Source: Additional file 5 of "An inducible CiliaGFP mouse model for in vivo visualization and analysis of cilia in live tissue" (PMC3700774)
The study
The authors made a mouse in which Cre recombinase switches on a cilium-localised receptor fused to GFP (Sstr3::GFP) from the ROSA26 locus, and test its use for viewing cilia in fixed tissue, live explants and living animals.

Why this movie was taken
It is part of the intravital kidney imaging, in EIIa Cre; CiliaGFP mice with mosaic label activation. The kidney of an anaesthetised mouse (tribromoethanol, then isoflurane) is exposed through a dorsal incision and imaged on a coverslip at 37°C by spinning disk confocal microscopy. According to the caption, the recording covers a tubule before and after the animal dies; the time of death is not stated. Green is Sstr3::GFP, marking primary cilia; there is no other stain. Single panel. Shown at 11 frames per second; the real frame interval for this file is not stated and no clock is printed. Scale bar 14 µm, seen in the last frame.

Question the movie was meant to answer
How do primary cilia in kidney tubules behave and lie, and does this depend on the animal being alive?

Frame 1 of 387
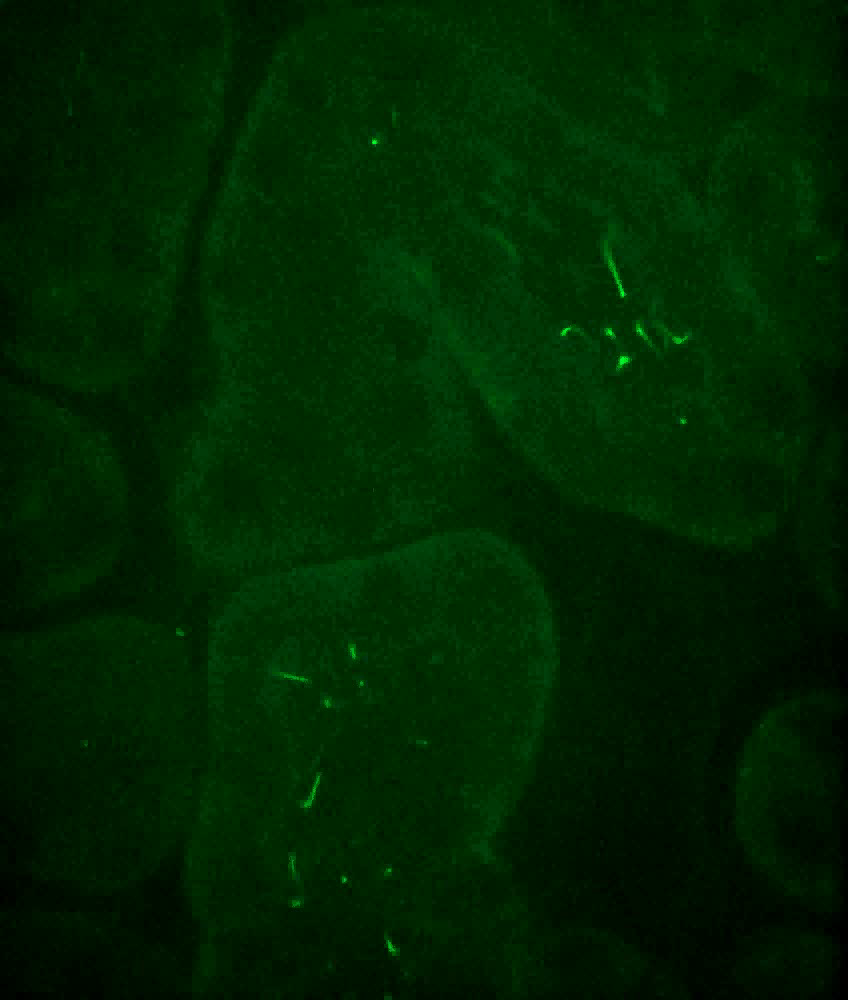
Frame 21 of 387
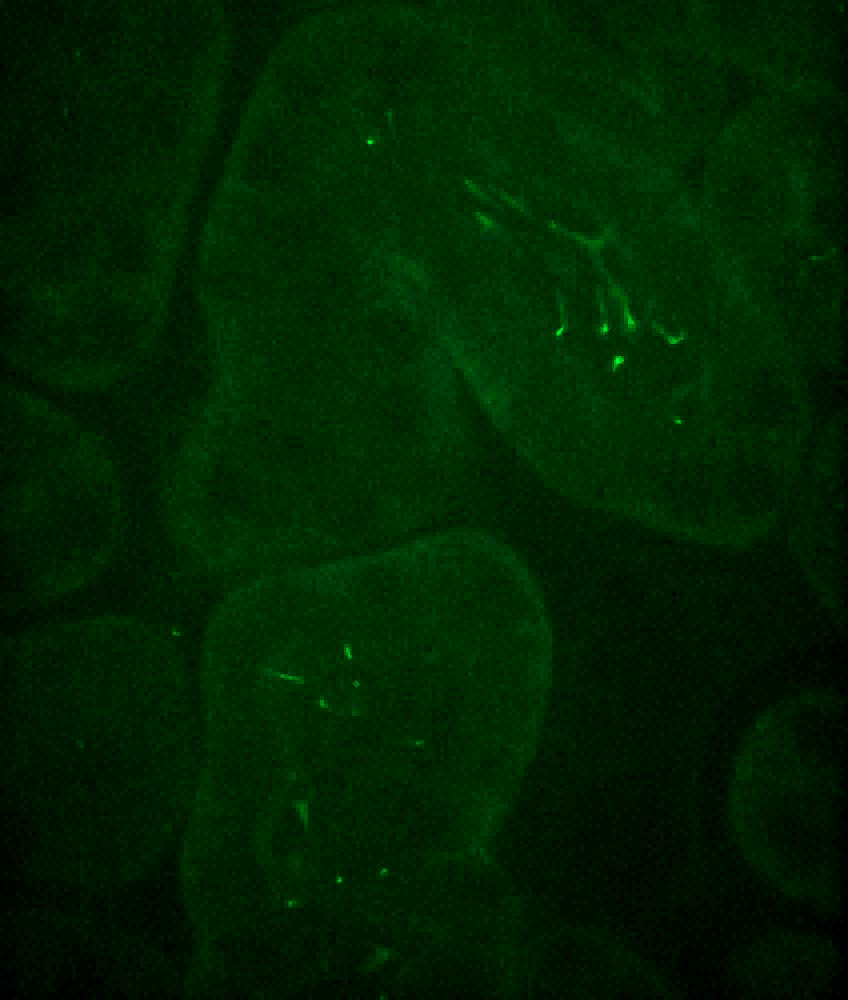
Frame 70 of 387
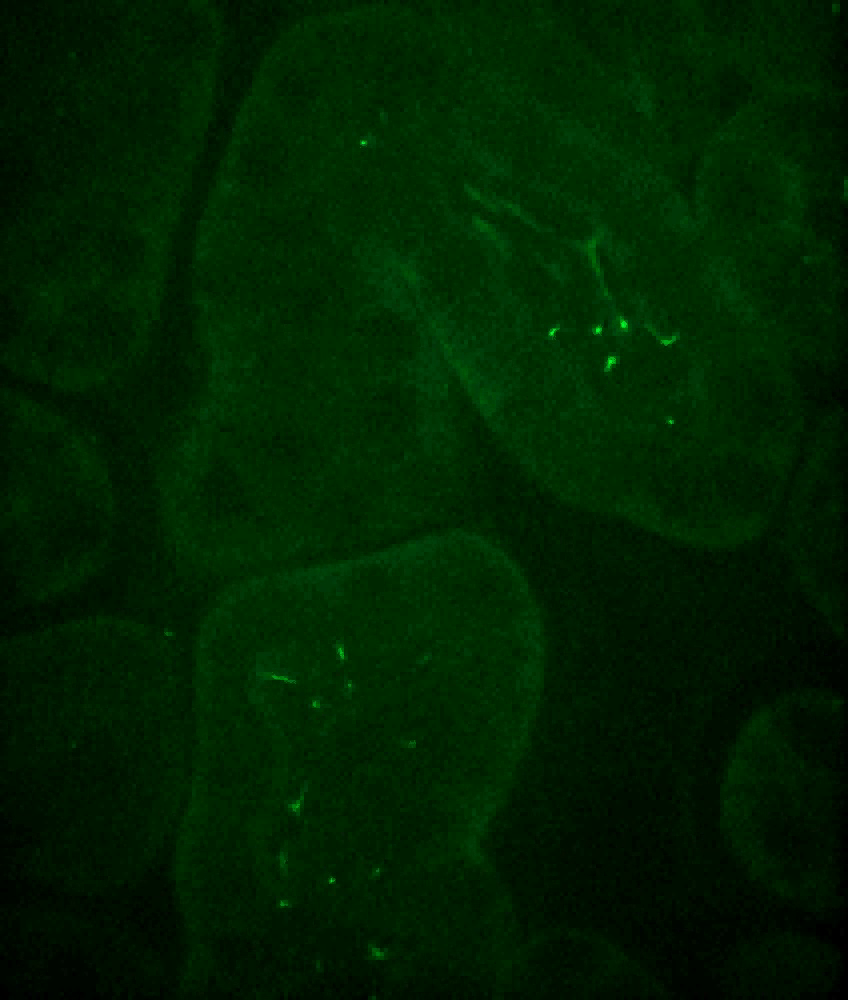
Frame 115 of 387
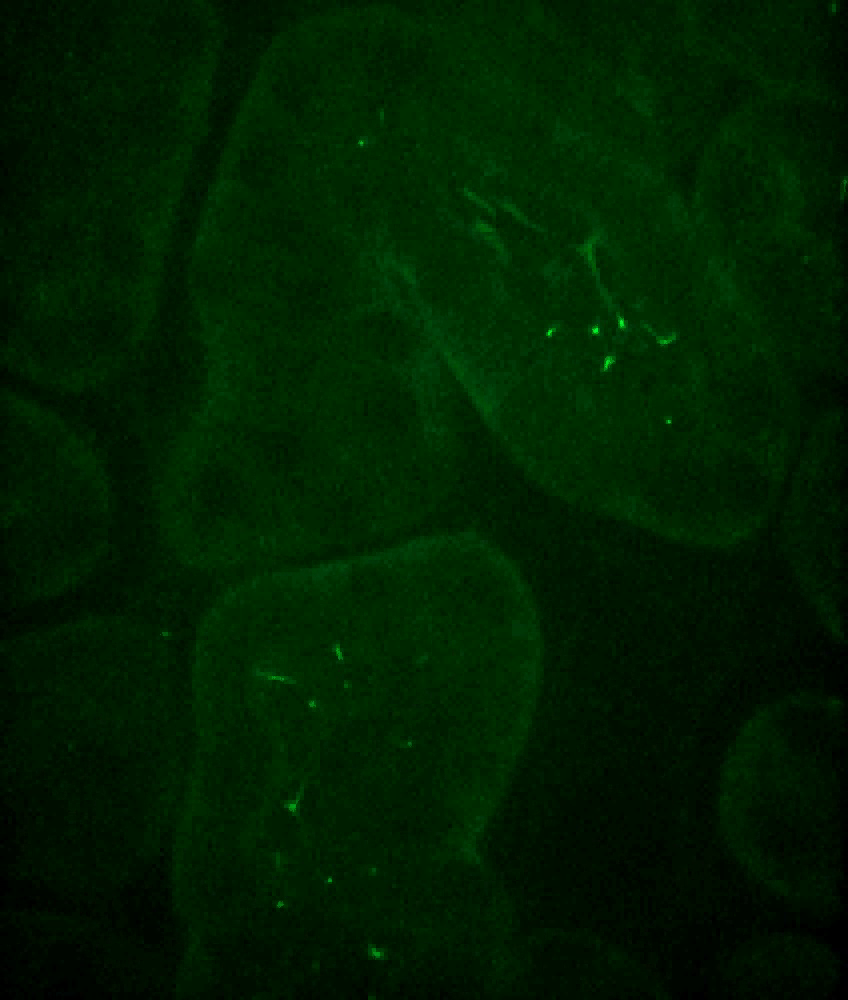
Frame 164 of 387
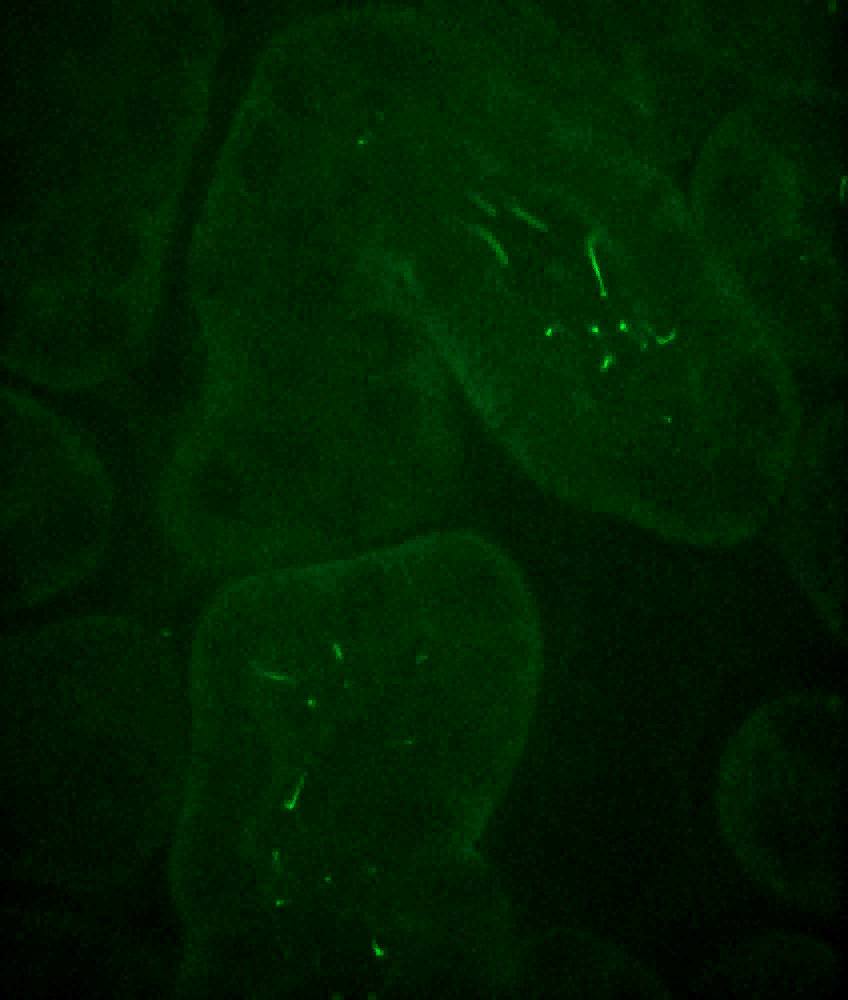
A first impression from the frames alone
The swing seems to quicken before it fails, but under-sampling could turn a slowing heartbeat into this. Seen: by my earlier counts the swing goes from about one per three frames to about one per two and a half, and many frames hold both postures in one exposure (for example 70, 115, 122, 133). Established: a rhythm above half the frame rate appears folded, so a true fall from about 0.67 to 0.60 cycles per frame would look like a rise from 0.33 to 0.40. Inference: the apparent quickening in a dying animal may be a real slowing. If playback at 11 frames per second were real time, which is not stated, the folded reading gives about 7.3 falling to 6.6 per second, close to an anaesthetised mouse heart rate. The direct reading gives about 3.7 rising to 4.4. Both readings, and higher folds, remain open.

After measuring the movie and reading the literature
Kidney cilia swing rate wanders before death
In one dying mouse, the swing of kidney cilia goes from about one per three movie frames to about one per two and a half, with a dip and an overshoot on the way; the movie is too slow to prove that this is real quickening, and a faint shaking of the tissue at nearly the same rhythm seems to go on after the cilia stop.

The decisive tests, ECG and faster recording, cannot be run here, and one substitute came out against my first reading.

In the kidney of one dying mouse, primary cilia of two tubules swing together and then stop. The first reader saw the swing quicken from one per three frames to one per two and a half, and warned that under-sampling could make a slowing heart look like this.

The change is seen in 2 of 2 tubules, but is not a simple quickening. The apparent rate is about 0.33 cycles per frame, dips to 0.30 near frames 25-31, climbs to 0.43 near 73-79, breaks near 85-97, then stays at 0.39-0.41 until the swing stops. No frames are duplicated and drift is slow apart from two jolts. Around the break the estimate does not clearly beat its shuffle.

Real rise or fold? The blur within frames favours an exposure of about 0.36 cycle. That suits nearly continuous exposure at the direct rate and rules out nearly continuous exposure at the folded rate, but a folded rate with exposure of about 60% of the frame fits too. I first argued that the later tissue rhythm joins the direct branch better. Checked box by box, direct beat a folded chirp in 3 of 5, and a folded rate that suddenly halves beat direct in 5 of 5, with more free parameters. Waveform asymmetry did not help. Rat asphyxia shows slowing, recovery and later block, which suits direct, but block also allows halving, and the folded rate gives ordinary anaesthetised mouse heart rates at 11 frames per second. I lean to direct at 55-60%. The first reader was right that both remain open.

After the cilia stop, cilium-poor tissue still shakes by a fraction of a pixel: at 0.404 in 3 of 5 boxes (frames 143-200), 0.208 in 4 of 5, and 0.128 in 3 of 5. Opposite half-fields agree well only late. During swinging the match to the cilium rate is weak: 3 of 5 boxes at frames 97-137, 1 of 5 and 0 of 5 earlier. Shaking is seen; the heart as its cause, and lost tubular flow as the reason for the stop, are untested.

The paper reports a 4.58 Hz oscillation, likens it to the heartbeat, could not measure heart rate and says movement stops almost immediately upon death. In the passages, figures and papers opened I found no rate course before the stop. S3 and S4 contain no death.

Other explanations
(1) First fold: true rate falls from about 0.70 to 0.57, then 0.59-0.61 (35-40%). FOR: 6.3-7.7 Hz at 11 fps, within the range for anaesthetised mice (isoflurane female median 416 bpm, 293-512; tribromoethanol 440, 356-551); S4 at its nominal rate gives 6.4-6.6 Hz; folded plus sudden halving fits the tissue rhythm as well or better in most boxes; AV block occurs late in asphyxia. AGAINST: needs exposure of about 60% of the frame. (2) Higher folds (under 5%): need exposure about a quarter of the frame and, at 11 fps, over 15 Hz. (3) Uneven frame interval or dropped frames (about 5%): could make the break near 91-93, less easily the smooth ramp over frames 28-76. (4) Drift or duplicates (under 2%): drift about 13 px over frames 1-100, slow and mostly horizontal, no duplicates, 2 of 2 tubules agree. (5) Active beating: unlikely; not directly tested.

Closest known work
Nearest: PMC3700774 (opened, passages), the same movie: heart-like passive oscillation ending at death; left as new is the rate course before the stop and a tissue rhythm after it. PMC3700750 (opened, passages): commentary, pulsatile motion at reduced heart rate. PMC8533031 (opened, passages): pulsatile tubule model citing 4.5 Hz and stop at death. PMC5816970 (opened, passages): rat asphyxia ECG, same order of rate changes, no kidney or cilia. PMC10290602 (opened, passages): mouse ECG ranges. PMC3543396 (listing only): motion artefacts in intravital imaging.

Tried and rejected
Chirp continuity as evidence for direct: whole-field result not upheld by region. Harmonic biphase as arrow of time: -10 to 21 degrees, SD 7-17 for tip traces, not decisive. Free-background exposure fit: 0.36 cycle best in sum, but 0.60 nearly as good, so background was then fixed. Half-field correlation: 0.21 vs null 0.24 at 64-137 (fails), 0.38 vs 0.35 at 145-200 (barely passes), 0.68 vs 0.17 and 0.78 vs 0.21 later. Half-field peaks lay within 0.01 of the cilium rate in 7 of 12 component-windows, in a search limited to 0.28-0.46. Box results that failed: lowL in all three post-stop windows, midR at 143-200, topR at 301-345. Whole-field 0.266 at 260-300 is below the null and 345-386 only at it. S4 as time-direction reference: unusable at 0.49 per kept frame. Low-frequency cilium peaks after frame 150: possibly made by the high-pass filter. Jolts at frames 9 and 61 (about 3.5 and 1.2 px) may be gasps; 2 events prove nothing.

